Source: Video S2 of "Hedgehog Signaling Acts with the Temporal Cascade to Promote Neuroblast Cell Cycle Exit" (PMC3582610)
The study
The authors ask what Hedgehog signalling does in neuroblasts, the neural stem cells of the Drosophila brain, after they resume dividing in the larva. They compare wild-type neuroblasts with clones in which the pathway is lost or over-activated. A neuroblast normally divides asymmetrically into a larger neuroblast and a smaller ganglion mother cell (GMC).

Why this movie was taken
It is one of a set of live recordings used to measure neuroblast cell cycle length in different genotypes. It shows a central brain neuroblast mutant for smo (allele smoIA3, which cannot transduce the Hedgehog signal) in an explanted larval brain, 72 h after larval hatching. CD8-GFP (green) marks cell membranes of the clone; histone-RFP (red) marks chromatin. Single panel, confocal, z-stacks every 5 min at 25°C. The printed clock (h:min:s) runs from -25 min to 1 h 50 min; what time zero marks is not stated. No scale is given.

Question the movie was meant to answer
Does this neuroblast divide during the recording, and if so, when and how far apart are its divisions?

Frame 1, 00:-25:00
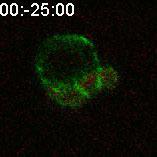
The large round cell is a neural stem cell, a neuroblast, and the smaller cells packed against one side are most likely its GMCs and their progeny, since a clone labelled with CD8-GFP descends from a single founder. In other work, a neuroblast entering mitosis sets up an apical Par complex and sends fate determinants such as Prospero and Numb to the opposite cortex. The spindle then aligns with that axis, and an off-centre furrow pinches off a small GMC while the neuroblast keeps most of the volume and cycles again, often within one to two hours in larvae. Without Smo, the cell cannot relay Hedgehog to the transcription factor Ci, so the recording tests whether losing that input alters the timing of division.

The neuroblast is probably in interphase now. Its histone-RFP is faint and dispersed through a broad interior poor in CD8-GFP, with no compact chromosome plate, and its outline shows no furrow. Weak signal means early prophase cannot be excluded. The small cells have clearer histone-RFP, consistent with chromatin packed into smaller nuclei. Their presence suggests that this neuroblast has already divided, though some divisions may have relied on leftover Smo, and one frame cannot say how recently.

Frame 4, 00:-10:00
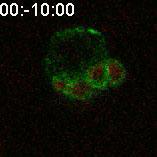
The neuroblast most likely stays in interphase through these 15 minutes. Its CD8-GFP outline neither pinches nor gains a new bud, and no membrane envelope gathers around a spindle inside it. In other work, larval neuroblasts need about 13 minutes from dismantling their nuclear pores to closing the furrow, roughly 5.5 minutes to anaphase and 7.5 more to constrict (PMC8491657, PMC4544045). A cell already that far into mitosis at the start should therefore have pinched or changed shape by now. Histone-RFP in its large interior is barely above background, so the lack of a visible chromosome plate adds little, and early prophase with an intact nucleus is harder to exclude. The cell is probably growing, replicating DNA or preparing for mitosis, which these two markers cannot tell apart.

The progeny remain attached as a cap on one side, and at least four small nuclei can now be made out. The nucleus beside the neuroblast changes from an elongated streak to a rounder shape. It could belong to a young GMC whose nucleus is still expanding after division, but a shift in focus or a tilt of the clone would look the same. No progeny cell visibly divides.

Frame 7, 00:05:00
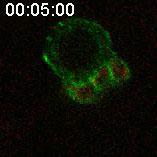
The neuroblast has still not divided, but it now looks rounder and its interior is better defined. A wide zone poor in CD8-GFP, most likely the nucleus, sits inside a rim of cytoplasm whose faint CD8-GFP probably comes from internal membranes. Histone-RFP in that zone remains barely above background, with no chromosome plate or separating sets, so the cell is probably in later interphase with a large, decondensed nucleus. The change builds over the 15 minutes and could mean growth or early rounding before mitosis, when cortical tension normally rises. A plane closer to the cell's equator would give the same look, so rounding alone does not show mitotic entry. Nothing in the neuroblast marks clock zero as a division.

The progeny stay attached. The small nucleus at the end of the cap farthest from the brighter pair fades from view, most likely because it left the plane as the clone shifted; no condensed fragments suggest death.

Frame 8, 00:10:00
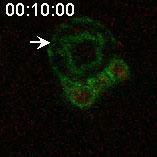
The neuroblast has probably entered mitosis. Within one 5-minute interval, CD8-GFP inside the cell gathers from a diffuse cytoplasmic rim into a distinct, roughly four-sided band around a smaller central zone, leaving a paler gap beneath the cortex. In other work, neuroblasts, unlike some cultured fly cells, pass through a semi-closed mitosis. They lose their nuclear pores but keep a multilayered nuclear envelope around the spindle, and CD8-GFP labels that envelope (PMC8491657). The band is probably this spindle envelope, which would put the cell near prophase, prometaphase or metaphase.

Histone-RFP in the central zone stays close to background, so chromosome condensation or alignment can be neither confirmed nor excluded. A new plane through the nucleus could shrink that zone, but would not readily explain both the band and the gap. The authors' arrow now points to this cell, presumably marking the event. The rounding at 00:05 therefore now looks more like late G2 or prophase than simple growth.

No furrow or new GMC is visible, and the existing progeny stay attached without visibly dividing.

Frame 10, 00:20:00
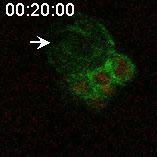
The neuroblast probably stays in mitosis until at least 00:15 and is leaving it by 00:20, but cytokinesis is not resolved. At 00:15 the cortex is smooth and round, as expected of a cell stiffened for division. The internal CD8-GFP band has become a smaller, rounder ring set away from the progeny, which fits a persisting spindle envelope. Histone-RFP shows no bright plate inside it, so the stage remains a guess.

By 00:20 the ring has broken up into diffuse signal and one curved streak, and the neuroblast's far cortex has faded. In other work, the envelope is remodelled and sealed around two nuclei about 3 minutes after anaphase begins (PMC8491657), so its loss here fits mitotic exit. At the same time CD8-GFP brightens where the neuroblast meets the outermost progeny cell, as crowded membranes of a budding GMC could do. However, about five progeny nuclei now appear instead of three, so the clone has probably tilted or shifted, giving a grazing view of the neuroblast. No furrow is visible, and none of these nuclei can be called a newborn GMC.

The outermost progeny cell looks larger with two histone-RFP patches, but no membrane separates them; chromatin texture or overlapping nuclei are as likely as division.

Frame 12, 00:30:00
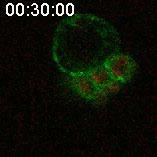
The neuroblast is probably back in interphase, though this movie does not show the cytokinesis that should have preceded it. By 00:25 its CD8-GFP outline is round again around a broad clear interior, and at 00:30 that interior persists, with histone-RFP barely above background and no compact chromosomes. The earlier band and ring have gone, as expected if a spindle envelope is remodelled and a nucleus re-forms. The authors' arrow is also gone, so the event they marked probably ended by about 00:20. A large clear zone this soon fits a returning nucleus. In other work, the neuroblast's daughter nucleus takes up most of the available internal membrane and reaches its full size about 8 minutes after anaphase begins (PMC8491657). A changed plane could add to the effect, so mitosis remains a strong inference rather than an observation.

A small CD8-GFP-bounded pocket with faint histone-RFP sits at the neuroblast's edge away from the progeny. It could be a newborn GMC or cytoplasm between membranes.

The outermost progeny cell now shows one nucleus with chromatin around a paler centre, perhaps a nucleolus, which argues against its having divided.

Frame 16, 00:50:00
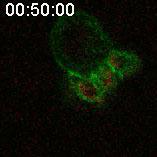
The outermost progeny cell is probably a GMC in mitosis, the terminal division that in most lineages yields two neurons or glia. Its histone-RFP gathers from a ring at 00:30 into coarse clumps, then into a compact bar at 00:40 and 00:45, when the cell is round with an arc of internal CD8-GFP beside the bar. This fits prophase leading to metaphase, so the earlier paler centre may have been condensing chromatin rather than a nucleolus alone. By 00:50 the bar is gone, faint chromatin lies toward the neuroblast, and the cell has lengthened away from it into a second lobe with little histone-RFP. Anaphase or telophase would explain this, with the outer chromosome set out of the plane. No second set or clear furrow is visible, so a shift of plane remains possible.

The neuroblast probably remains in interphase. It becomes pear-shaped toward its progeny, probably through deformation or tilt, but its large interior shows no spindle envelope. The edge pocket does not persist as a nucleated cell, which weakens the case for a GMC there. The bright bar in the progeny does not count against the neuroblast's own mitosis at 00:10 to 00:15, because neuroblast histone-RFP stays within a few percent of the progeny's level above background, so even condensed chromosomes could be missed.

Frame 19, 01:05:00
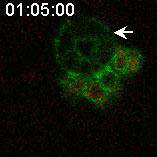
The neuroblast has probably entered mitosis a second time. It is round with a wide, clear interior at 01:00. By 01:05, CD8-GFP surrounds a much smaller central zone, with a darker gap beneath the cortex. This resembles the first event, and the authors' arrow returns, so a recurring spindle envelope fits better than two chance changes of plane. The ring is already as compact as the one at 00:15, so the cell may be a little further into mitosis than at 00:10, or the plane may cut the envelope off-centre. Histone-RFP shows no plate, but it is too weak in this cell to expect one, and the progeny also shift in view.

If both events are mitotic entries, they are about 55 minutes apart, give or take 5. This smo mutant neuroblast therefore keeps cycling quickly, near the fast end of the 45 to 90 minutes reported for neuroblasts in other work (PMC8491657). In the study's wild-type recording, successive spindles appear about 90 minutes apart, so losing Hedgehog input may shorten the cycle, but that compares one cell with one cell. The intervening cytokinesis remains unseen.

The outermost progeny cell may have finished dividing: two histone-RFP patches with CD8-GFP between them now occupy its place, as sibling daughters would, but tilt could bring in a neighbour.

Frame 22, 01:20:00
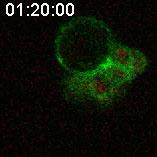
The neuroblast has probably passed through mitosis again, with an orderly sequence of internal membranes. At 01:10 the CD8-GFP that enclosed a small central zone becomes a long, tapered, eye-shaped envelope, with one end pointing at the cortex beside the progeny. This is the clearest sign yet of a spindle envelope, and a spindle so aligned would place the next GMC against its older relatives, as neuroblasts usually do by orienting on their last-born daughter (PMC6138640). By 01:15 the envelope has dispersed, and by 01:20 the cell is round with a broad, clear interior and the authors' arrow has gone.

The appearance, dispersal and recovery each follow their counterparts in the first event by 55 minutes. The middle stage differs, a ring at 00:15 but an eye at 01:10, perhaps because the first spindle was cut more nearly end-on. The recurrence makes chance changes of plane an unlikely explanation and supports a cycle of about that length without Smo.

Cytokinesis still goes unseen. CD8-GFP thickens at the progeny-side edge at 01:15, near where the spindle end pointed. By 01:20 that junction holds the densest CD8-GFP of the movie so far, as the folded membranes of a budding GMC could. No furrow or newborn nucleus can be distinguished, but a new GMC would inherit the neuroblast's weak histone-RFP and its nucleus could easily be missed. The wide clear interior may include cytoplasm as well as a re-forming nucleus.

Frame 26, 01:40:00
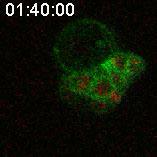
The neuroblast is probably in interphase again, growing and preparing for its next division. From 01:20 to 01:40 it keeps a broad, clear interior with no spindle-like envelope or furrow. This matches the quiet stretch after the first event, and a cycle of about 55 minutes would put the next mitotic entry near 02:00, after the recording ends. By 01:40 a small internal patch appears, more likely from a changed plane than from a new mitosis.

The dense CD8-GFP at the junction with the outermost progeny persists for all 20 minutes, so it is a lasting structure rather than a flicker. It sits where the spindle end pointed, so it may be the membranes of the GMC just born, although no rounded cell or nucleus resolves within it.

The progeny now show seven or eight nuclei instead of about five. No separating chromosome sets precede this, so tilt probably reveals existing cells. A nucleus at the other end of the cap, faint at 01:20, becomes larger and clearer by 01:35. Its distance from that spindle end makes it more likely an older cell turning into view than the newborn GMC.

At 01:40 a small nucleus on the outer rim of the cap becomes compact and about as bright as the earlier metaphase bar, so it may hold condensed chromatin, either in mitosis or in a dying cell. The largest nucleus turns coarsely clumped. One frame cannot establish either.

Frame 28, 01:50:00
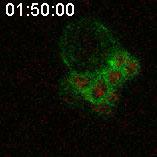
The neuroblast probably ends the recording in later interphase, without a third mitosis. From 01:40 to 01:50 it shows no spindle-like envelope or furrow. By 01:50 faint internal CD8-GFP borders a central zone with barely detectable histone-RFP, probably cytoplasm around a large nucleus, though the weaker, more angular cortex suggests a changed plane. The internal patch at 01:40 is gone by 01:45, so it was not the start of a spindle envelope. Forty-five minutes after the second probable entry, this quiet state is compatible with a 55-minute cycle but does not test it. The dense CD8-GFP at the junction with the outermost progeny remains, still without a resolvable newborn cell.

The compact bright nucleus on the cap's rim fades by 01:45 without a sister set, so it probably left the plane and its mitosis or death is unproved. The largest progeny nucleus forms no metaphase bar within 10 minutes, which weakens my prophase suggestion. A neighbouring small nucleus looks larger and fuller while outer ones dim, most simply a tilt.

The movie therefore supports two probable divisions, entered near 00:10 and 01:05. The study's wild-type and ptc mutant recordings mark divisions about 90 minutes and 4.5 hours apart. The three cells together fit a Hedgehog pathway that slows the neuroblast cycle, although one cell per genotype cannot establish that.

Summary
A neuroblast renews itself by dividing asymmetrically, keeping most of its volume and budding off small GMCs. In most lineages each GMC then divides once into two neurons or glia. Here a smo mutant neuroblast carries its progeny as a cap on one side. From -25 min to 00:05 it is probably in interphase, and becomes rounder near the end. At 00:10 internal CD8-GFP gathers around a smaller central zone, probably the nuclear envelope that neuroblasts keep around the spindle. The envelope shrinks by 00:15 and disperses by 00:20, and the cell looks interphase-like by 00:25 to 00:30. The sequence recurs from 01:05, becomes eye-shaped at 01:10, with one end toward the progeny, and disperses by 01:15. From 01:20 to the end, dense CD8-GFP persists at the junction near that spindle end, perhaps membranes of a new GMC. A third division does not begin by 01:50. One progeny cell probably reaches metaphase at 00:40 to 00:45 and lengthens by 00:50. More progeny nuclei are visible at the end, but tilt could account for them.

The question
Yes, very probably. The neuroblast divides twice, entering mitosis near 00:10 and 01:05, about 55 minutes apart, give or take 5. The main evidence is the recurring CD8-GFP envelope at 00:10 to 00:15 and 01:05 to 01:10, followed by return to a broad, clear interior at 00:25 to 00:30 and 01:20. In other work CD8-GFP marks just such an envelope throughout neuroblast mitosis (PMC8491657). The authors' arrow appears with both events, so it supports this reading but is not independent proof. No frame shows a neuroblast metaphase plate, separating chromosomes, a furrow or a definite newborn GMC. Histone-RFP in this cell is too weak for a missing plate to count against division. In the study's companion movies, marked divisions are about 90 minutes apart in a wild-type neuroblast and about 4.5 hours apart in a ptc mutant, where the pathway is overactive. The order fits Hedgehog signalling slowing the cycle, but there is one interval from one cell per genotype, and other work reports 45 to 90 minutes for neuroblasts in general.

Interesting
1. The neuroblast probably wraps its spindle in persisting nuclear membrane, which becomes eye-shaped at 01:10. In other work this semi-closed mitosis keeps large organelles out of the spindle region and is remodelled into a large and a small nucleus (PMC8491657). I am confident of the rearrangement and fairly confident of its identity. Imaging tubulin and a lamin with CD8-GFP would show whether it is normal without Smo.

2. The neuroblast's histone-RFP stays near background, far below its progeny's, even during both probable mitoses. The companion wild-type and ptc mutant neuroblasts are also much dimmer than their progeny, so loss of Smo is unlikely to be the cause. Weak reporter expression or slow incorporation in a fast-cycling cell is my guess. A newborn GMC would inherit that dim chromatin, as a new daughter does in the ptc movie, so counting bright nuclei may miss it. Full z-stacks with a DNA dye would test this.

3. A progeny cell, probably a GMC, forms a compact chromatin bar at 00:40 to 00:45 and stretches into two lobes by 00:50, suggesting that GMC mitosis can proceed without Smo. I am fairly confident of metaphase, less so of completion. Tracking Prospero-positive GMCs in mutant and wild-type clones would show whether their timing or daughter fates change.

